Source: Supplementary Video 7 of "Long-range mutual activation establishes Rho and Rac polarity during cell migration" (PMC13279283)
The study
The authors use light to switch on Rac or Rho in a small region of initially unpolarized human neutrophil-like HL-60 cells, and combine this with mechanical perturbations and modelling to ask how the front (Rac) and back (Rho) programmes are positioned in a cell.

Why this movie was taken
It follows a membrane-to-cortex attachment (MCA) protein during local Rho activation. The cell carries opto-LARG, a light-recruited activator of Rho, which drives myosin-based contraction. Left: Ezrin–mCherry (blue-violet on white), a protein linking the plasma membrane to the actin cortex. Right: the same cell stained with the membrane dye CellMask (black on white). Darker means more signal. Spinning-disc confocal, 37 °C. The methods give a light spot of about 1 µm radius, applied for 90 s; its position and start time are not marked in the first and last frames. Printed clock 0 to 240 s. Scale bar 10 µm.

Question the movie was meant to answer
Does the distribution of ezrin around the cell edge change when Rho is activated locally, and if so, where and when?

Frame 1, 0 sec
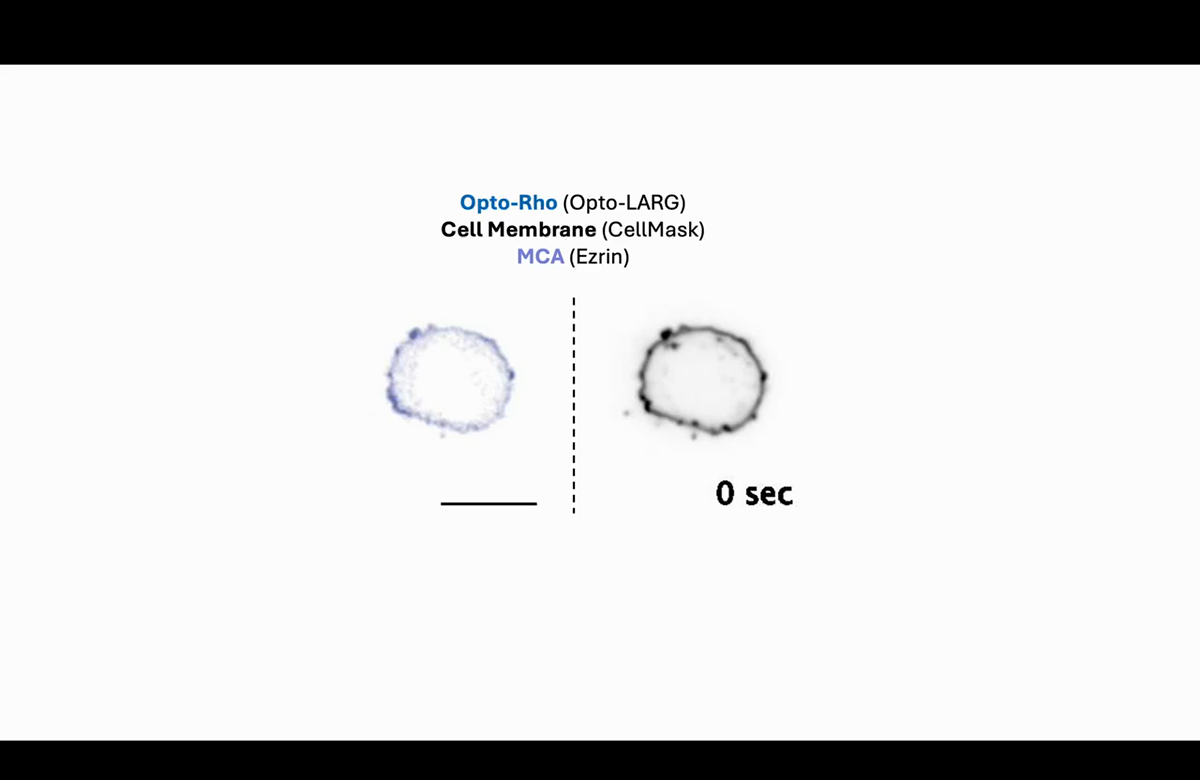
This neutrophil-like cell is at rest and unpolarized: its outline is nearly round, about 11 by 13 µm, with no broad leading edge or narrowed tail. Its surface is a plasma membrane held against a thin actomyosin cortex. Ezrin is one of the tethers between them; from other work, its FERM domain binds PIP2 and membrane proteins, while its phosphorylated, open form grips actin through its tail. When such a cell migrates, Rac drives actin assembly at the front, and Rho, through ROCK and myosin II, contracts the back.

Opto-LARG will let light load Rho with GTP at one small spot. Local contraction could recruit ezrin there, or pull the cortex toward the spot and carry ezrin along, perhaps loosening attachment elsewhere and making protrusion easier there.

For now ezrin lines the whole perimeter and is sparse in the cell interior, so attachment probably extends all around the cell. It is not perfectly even: one flank and several small bumps hold more. CellMask is also denser at many of these places, so folded membrane or small protrusions probably explain much of the excess, rather than more tethers per unit membrane. Later ezrin changes must therefore be judged against the membrane signal. Nothing here shows Rho activation yet.

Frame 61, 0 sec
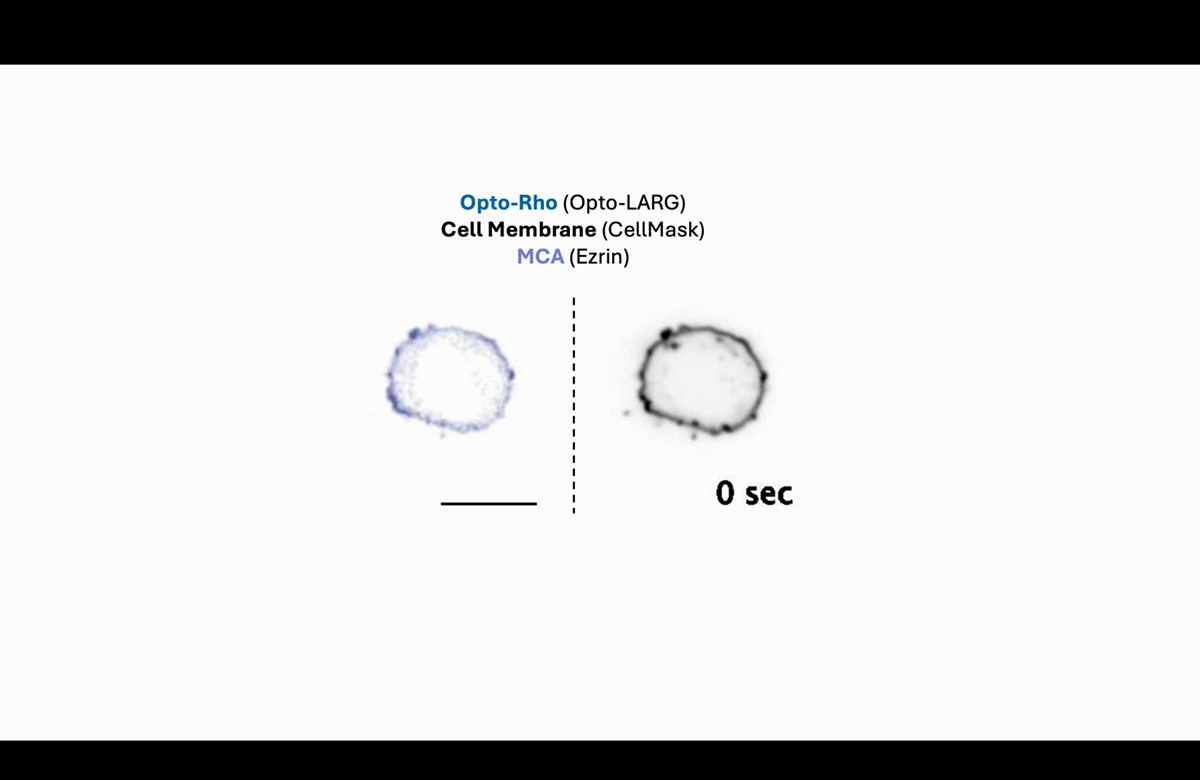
The cell has not visibly changed: the clock still reads 0 s, and both the ezrin lining and the CellMask outline match the previous frame bump for bump. Because no experimental time has passed, this is the same resting moment. It cannot show whether the ezrin-rich flank and bumps are stable, or how fast ezrin tethers exchange at the cortex, and it says nothing yet about a response to Rho.

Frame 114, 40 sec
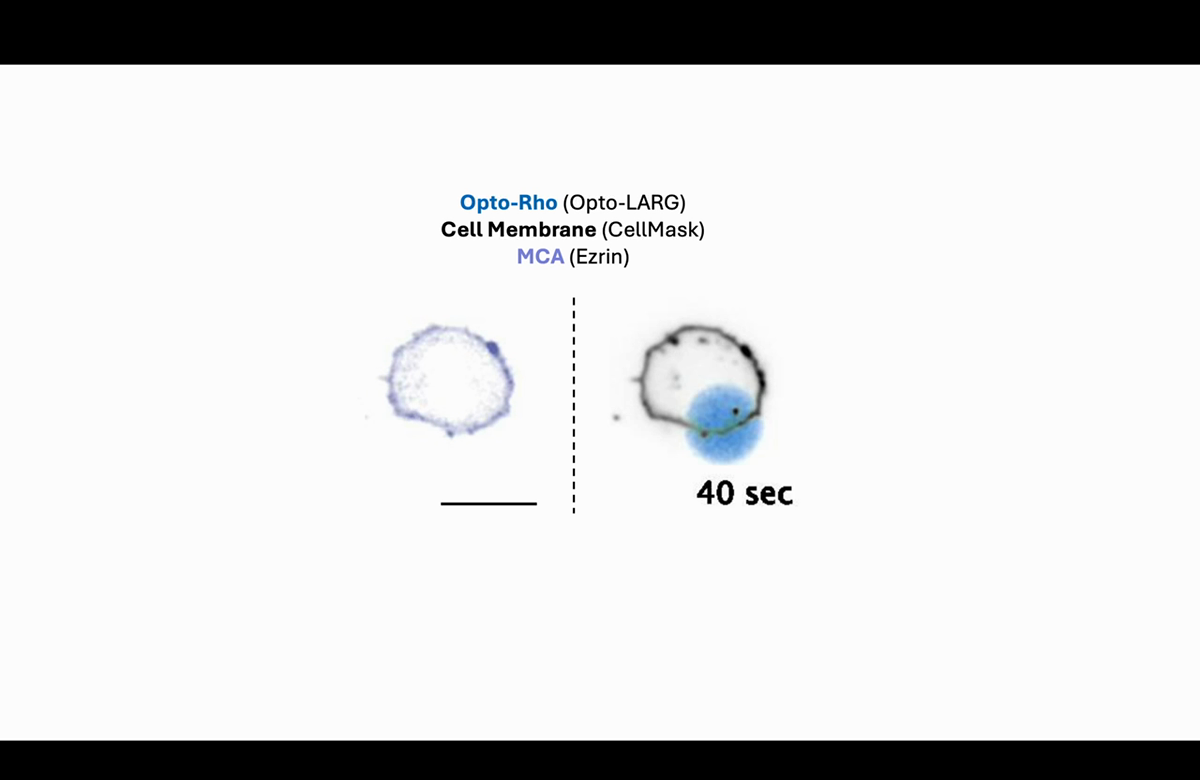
The cell spends these 40 s remodelling its surface without polarizing, and light recruitment of opto-LARG starts only at their end, at the edge marked by the disc. The disc arrives with the next membrane image, just before the clock turns, so light onset lies between 40 and 50 s. It spans nearly 8 µm, well over the 1 µm radius in the methods, so it shows the site better than the exact zone of Rho activation.

Before the light, ezrin had already begun to change sides. The ezrin-rich far bump and lower flank seen at 0 s faded, a new bump grew on the opposite shoulder from about 20 s, and ezrin along the future target edge rose by roughly a third. Ezrin's bias thus swung from slightly away from the target to slightly toward it with no Rho input. A thin spike, probably a filopodium, emerged from the side farther from the target. CellMask rises at the new bump too, so a small membrane fold or protrusion probably explains part of the ezrin there.

The resting attachment pattern therefore rearranges within tens of seconds, and a later drift in the same direction is not by itself a Rho response; it must exceed this trend. RhoA, ROCK and myosin have had almost no time to act.

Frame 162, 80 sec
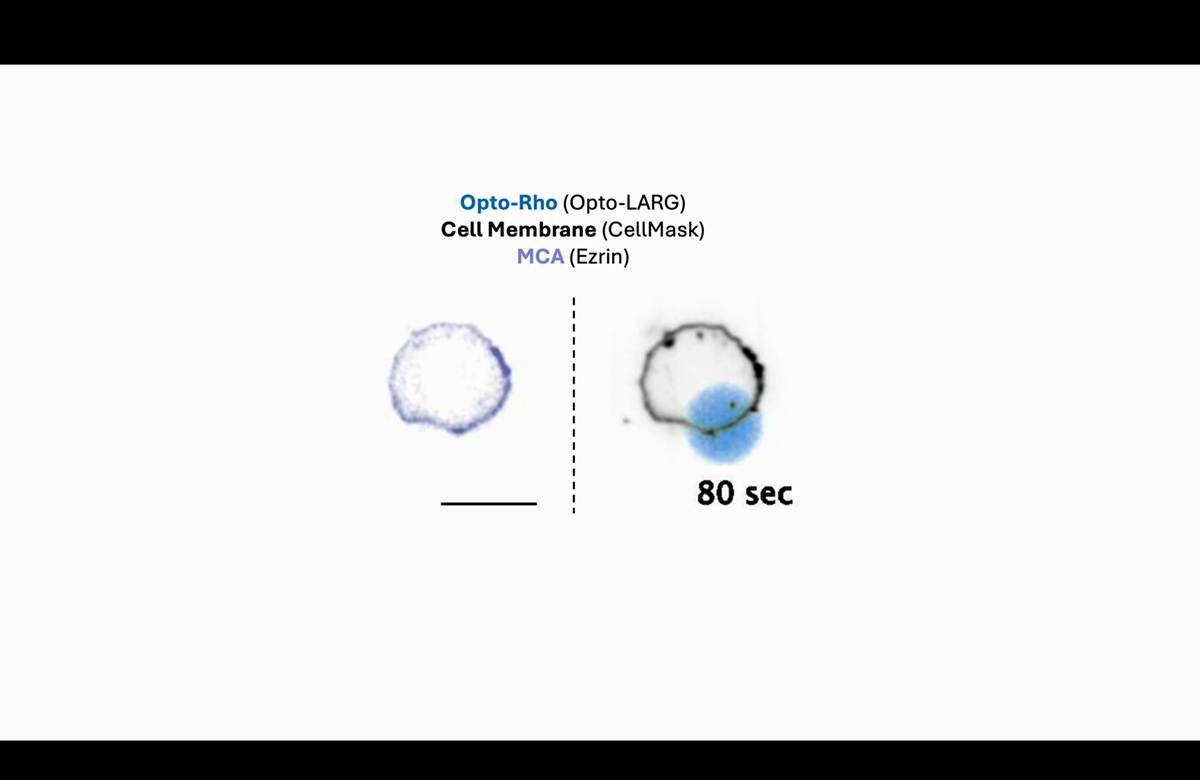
Ezrin is becoming asymmetric over the first 30 to 40 s of light, building up on the Rho side and, more modestly, thinning opposite. The shoulder bump next to the target extends along the flank into a thick, nearly continuous band reaching the lit zone by 60 to 70 s. By 80 to 90 s the lining along the target edge carries about a third more ezrin than at 40 s, and the edge directly opposite has become faint and patchy.

CellMask thickens with the flank band, so folded membrane explains much of that gain. Opposite the target CellMask stays continuous while ezrin per membrane slips by about a tenth at 80 s and a quarter at 90 s, so attachment there has probably weakened. Both trends began before the light and show no sharp break when it starts, so Rho may be amplifying a drift already under way. Bleaching alone would not raise the flank. Rho-driven myosin contraction probably draws cortex and bound ezrin toward the target. Local activation could contribute: in endothelial cells Rho activates ezrin through SLK and LOK kinases before myosin builds up (PMC11378911).

The far-side spike has retracted, and the target edge shows no new deep indentation. A faint CellMask haze lies just outside the thinned edge, beside a dense membrane fold, and may be an early or out-of-focus protrusion, but it is too weak to call.

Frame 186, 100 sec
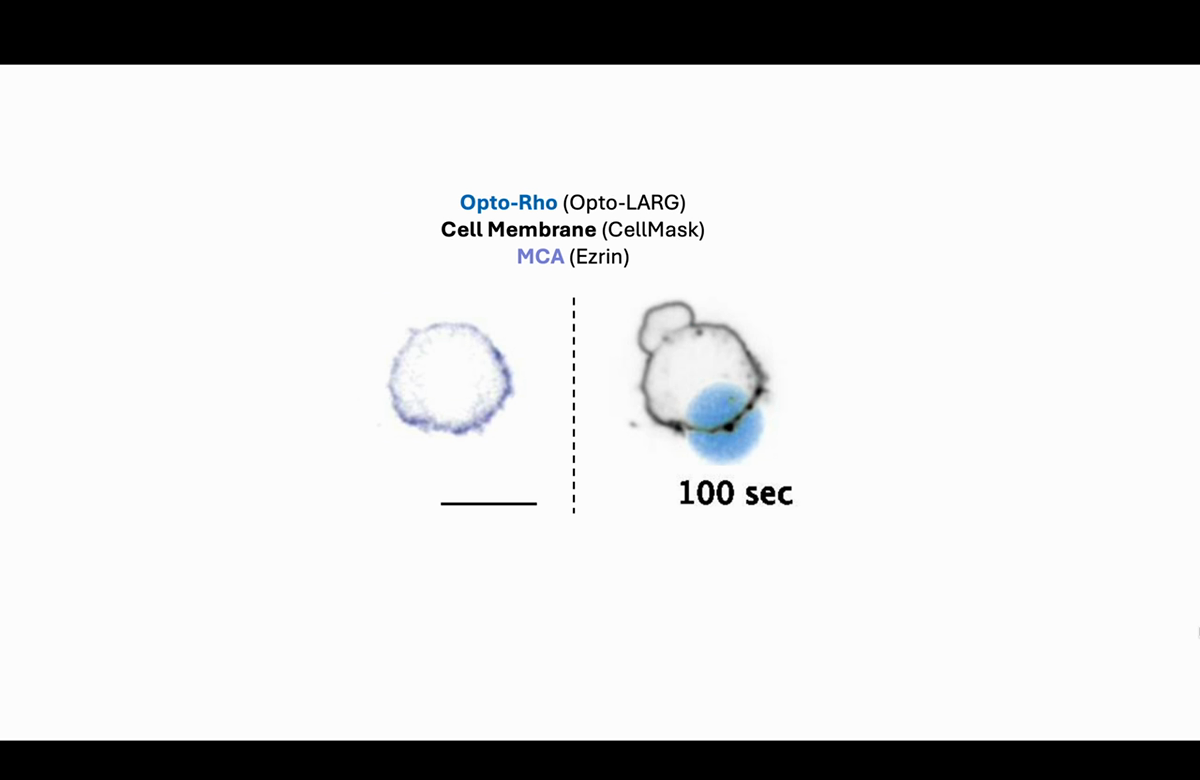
The cell now protrudes on the side away from the Rho target, where ezrin had thinned. The membrane is still round in the 100 s image, and in the next one, about 10 s later, a smooth, rounded bulge about 7 µm wide pushes nearly 3 µm beyond the far edge. Its speed and balloon shape, with only faint CellMask across the base, suggest a bleb: myosin contraction probably raises internal pressure, and membrane lifts off where tethers are sparse. Rac-driven actin assembly could also contribute; no actin or Rac marker tests this here.

Ezrin thinning came first: between 80 and 100 s ezrin per membrane opposite the target fell by about a quarter, faster than before, so weakened attachment may permit the protrusion rather than result from it. A dense membrane fold at this shoulder, seen at 80 to 90 s, is gone at 100 s, replaced by a small pointed spike just where the bulge emerges, so the fold may have supplied some of its membrane. Whether the bulge lacks ezrin is still open, because the ezrin image did not update with the membrane and matches the outline just before it.

Ezrin meanwhile leaves its compact flank band and spreads along the target-side edge, gaining also on the flank at the target's other side. The edge turns rough with small projections, and CellMask clumps there too, so folded surface explains part of that gain.

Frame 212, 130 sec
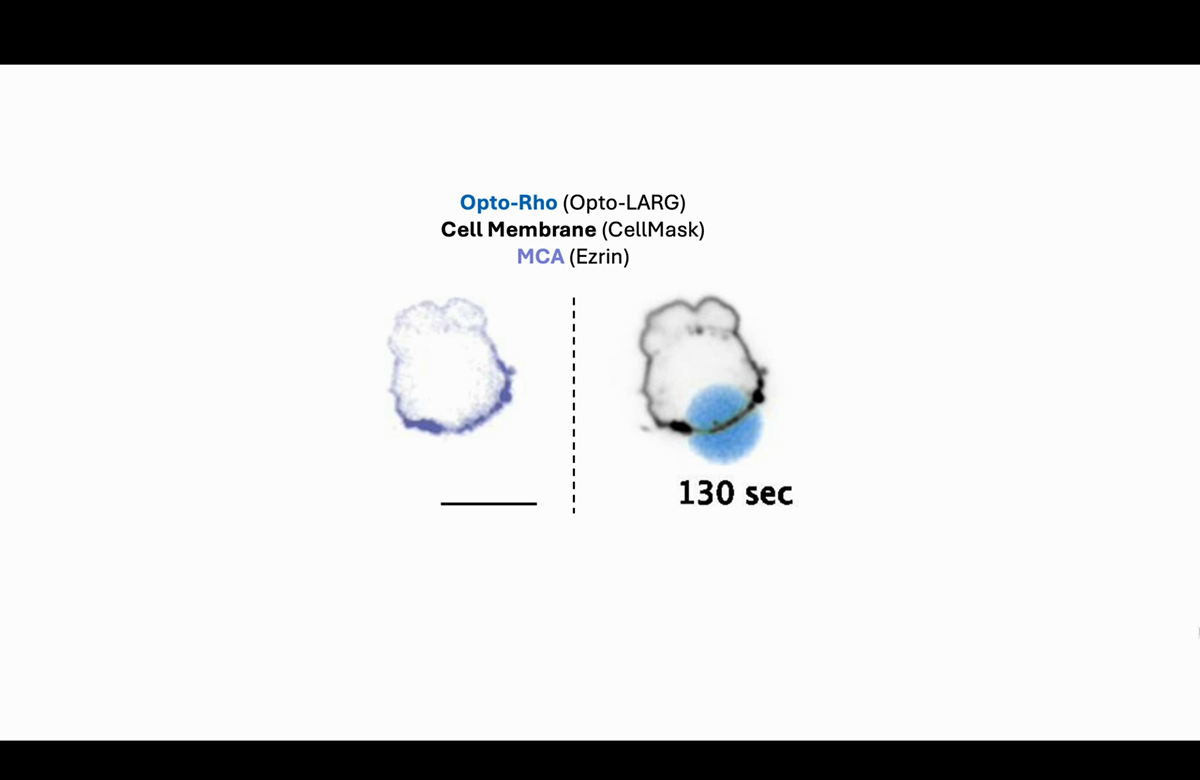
The Rho-activated cell now has two opposite ends: an ezrin-poor protruding side and an ezrin-rich, probably contracted side. This answers the open question: once the ezrin image catches up at 110 s, the first bulge carries only faint ezrin, although its CellMask rim is strong, so it has about half as much ezrin per membrane as the neighbouring unblebbed side.

By 120 s a second rounded lobe has swelled beside the first, across the far edge, and by 130 s growth has stopped. A speckled line of ezrin and CellMask remains across the base, probably old cortex left behind as membrane peeled away. This strengthens the bleb reading, though Rac-driven actin remains untested. The little ezrin on the lobes rises slightly from 110 to 130 s, which may mark early reattachment. The lit edge itself has moved inward by only a few tenths of a micrometre while the section swelled by about a quarter, so some of the volume in the lobes must come from other planes.

Around the target, ezrin condenses into a thick band with dense clumps just beyond both edges of the lit zone. CellMask clumps there too, so contraction probably gathers folded membrane, cortex and ezrin together; local ezrin activation may add to this.

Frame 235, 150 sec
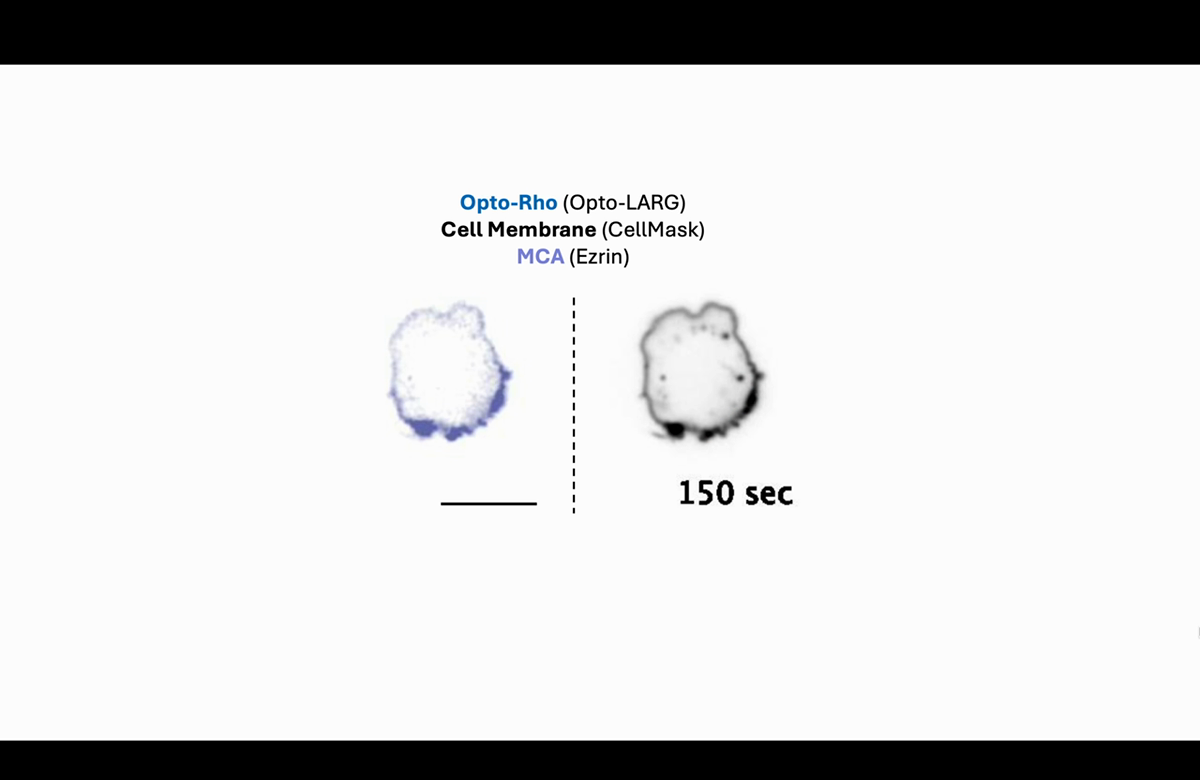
The cell keeps its two-ended organization as the Rho input ends: the light is off by 140 s, matching the 90 s pulse, yet ezrin stays concentrated on the formerly lit side, with the bias no weaker than at 130 s. The light tool is probably of the iLID type, which releases its cargo with a half-time near 20 s in HeLa cells (PMC10393062), and RhoA and myosin activity may outlast it, so this short delay cannot show whether the polarity sustains itself.

The back edge becomes lumpy, with small projections and a very slight outward shift below the target, and ezrin gathers in coarse clumps. CellMask clumps match them, so membrane has probably buckled. The flank beside the target meanwhile draws inward by about 0.3 µm, so continued contraction explains the crumpling at least as well as easing would.

At the front, the lobes have already lost nearly a third of their area, the side notch smooths, and the basal line breaks into scattered spots. Ezrin remains weak there but traces the rim a little more clearly. This fits blebs rebuilding a cortex while the old one disassembles. New CellMask spots inside may be endocytic vesicles or membrane folds; similar spots lay under this edge before the light, so they need not be products of the blebs.

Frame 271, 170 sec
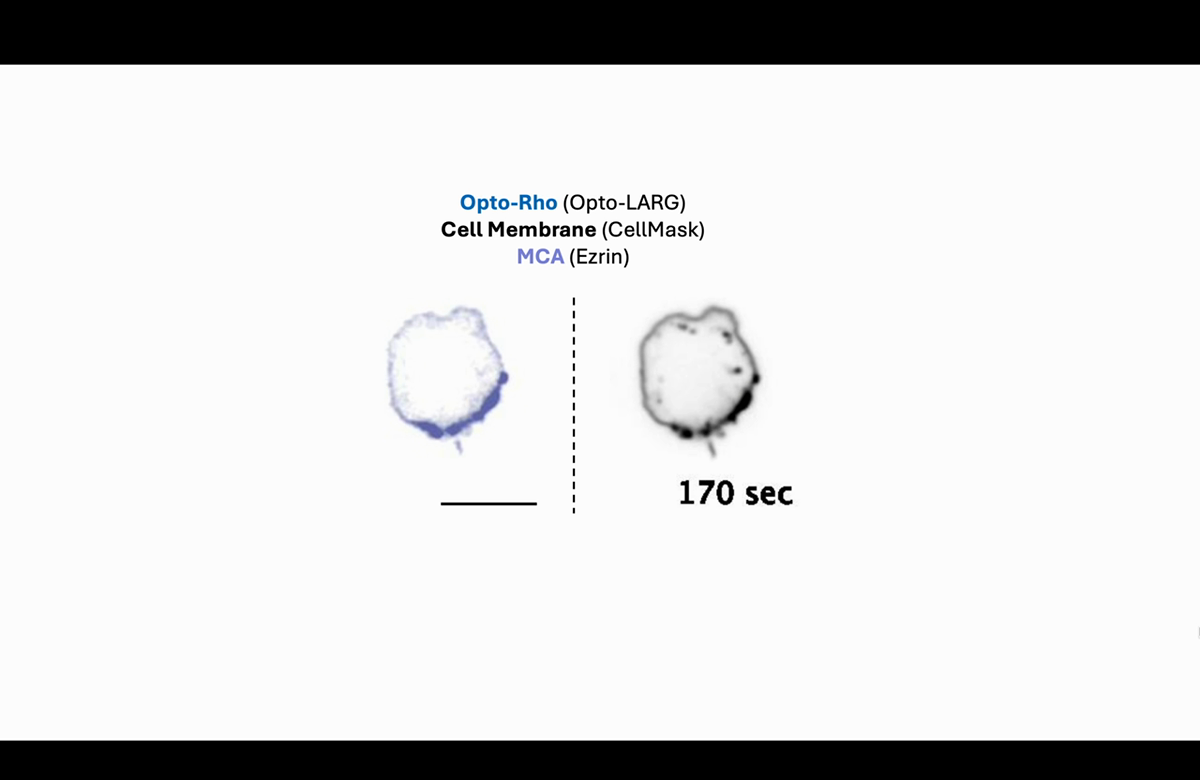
The cell keeps its ezrin-rich back and ezrin-poor front 30 to 40 s after the light went off, so the asymmetry outlasts the direct input. Lingering RhoA–myosin activity or slow ezrin redistribution could explain this; it need not be self-sustaining.

The formerly lit edge becomes more compact: its coarse clumps shrink and merge into a smoother ezrin band, its outer corner draws inward by about half a micrometre, and the small knob at its flank end slides more than 1 µm along the edge toward the old target. CellMask still peaks along this band, so folded membrane remains part of the signal. Continued contraction fits better now than the easing suggested at 150 s, though folds may simply be resorbing.

A thin spike about 2 µm long appears beyond the back, carrying both markers. It reaches past the earlier edge, so it is probably a microspike, or a fibre swinging into focus, rather than membrane left by retraction.

The front lobes keep sinking slowly, losing roughly another fifth of their area, with ezrin still faint. CellMask spots beneath them have little matching ezrin, which favours endocytic vesicles over old cortex without proving it.

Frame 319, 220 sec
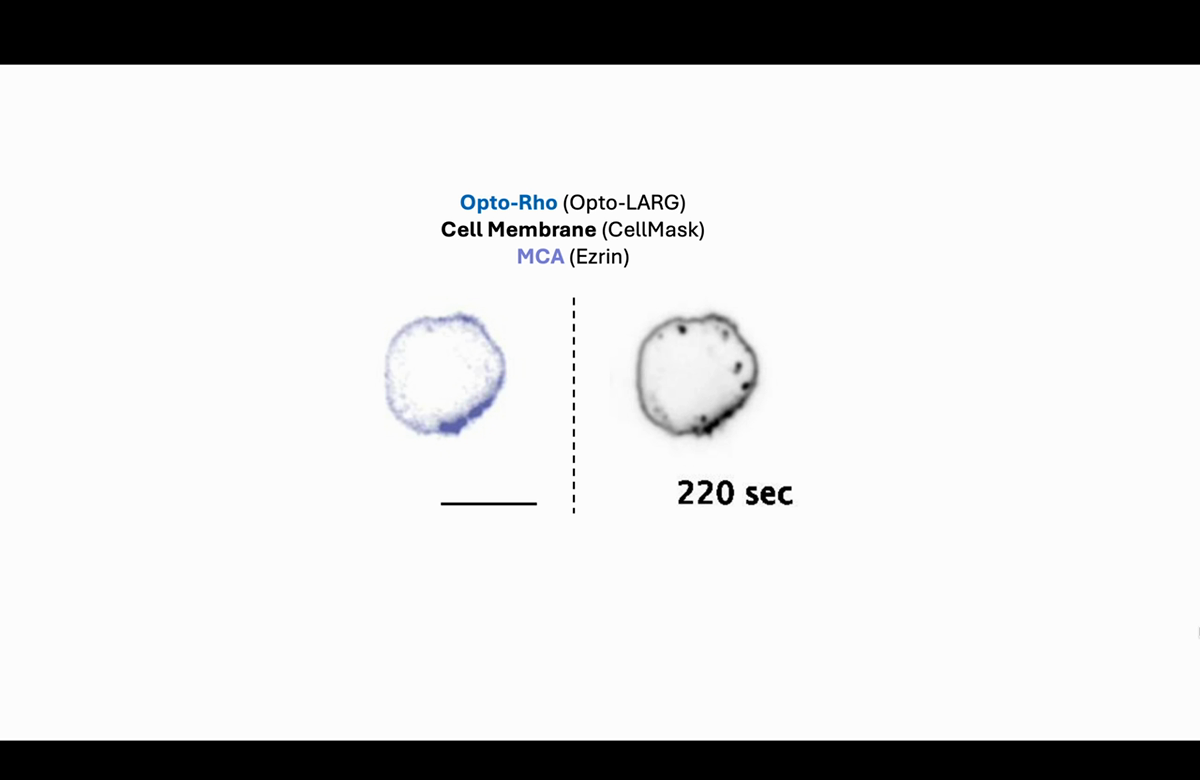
The cell is losing its two-ended organization now that the Rho input is gone: the ezrin bias toward the old target falls by about a third over roughly 80 s after light-off rather than sustaining itself fully. From 190 s, the ezrin band at the formerly lit edge retreats from both ends into a shorter arc, and CellMask thins and becomes beaded at those ends, so gathered membrane there is probably unfolding or being taken up. At the centre of the arc neither marker fades. The knob at the flank end keeps sliding toward the old target, and the lit edge draws in by about half a micrometre. Residual contraction therefore probably still pulls cortex inward even as the band shrinks. The back spike shortens and is gone by 220 s.

At the front, the remaining lobe sinks and its notch fills, leaving a nearly round cell. Ezrin now draws a more continuous line along that edge, rising far more than CellMask, so tethers per membrane have probably increased. That fits a bleb regaining cortex and attachment; blebs elsewhere typically retract over 1 to 2 min (PMC4632591), as here. The side between front and back does not recover: its ezrin stays near its lowest level. CellMask spots persist just inside the front and flank with little ezrin, still favouring endocytic vesicles. A clear ezrin bias remains at the back.

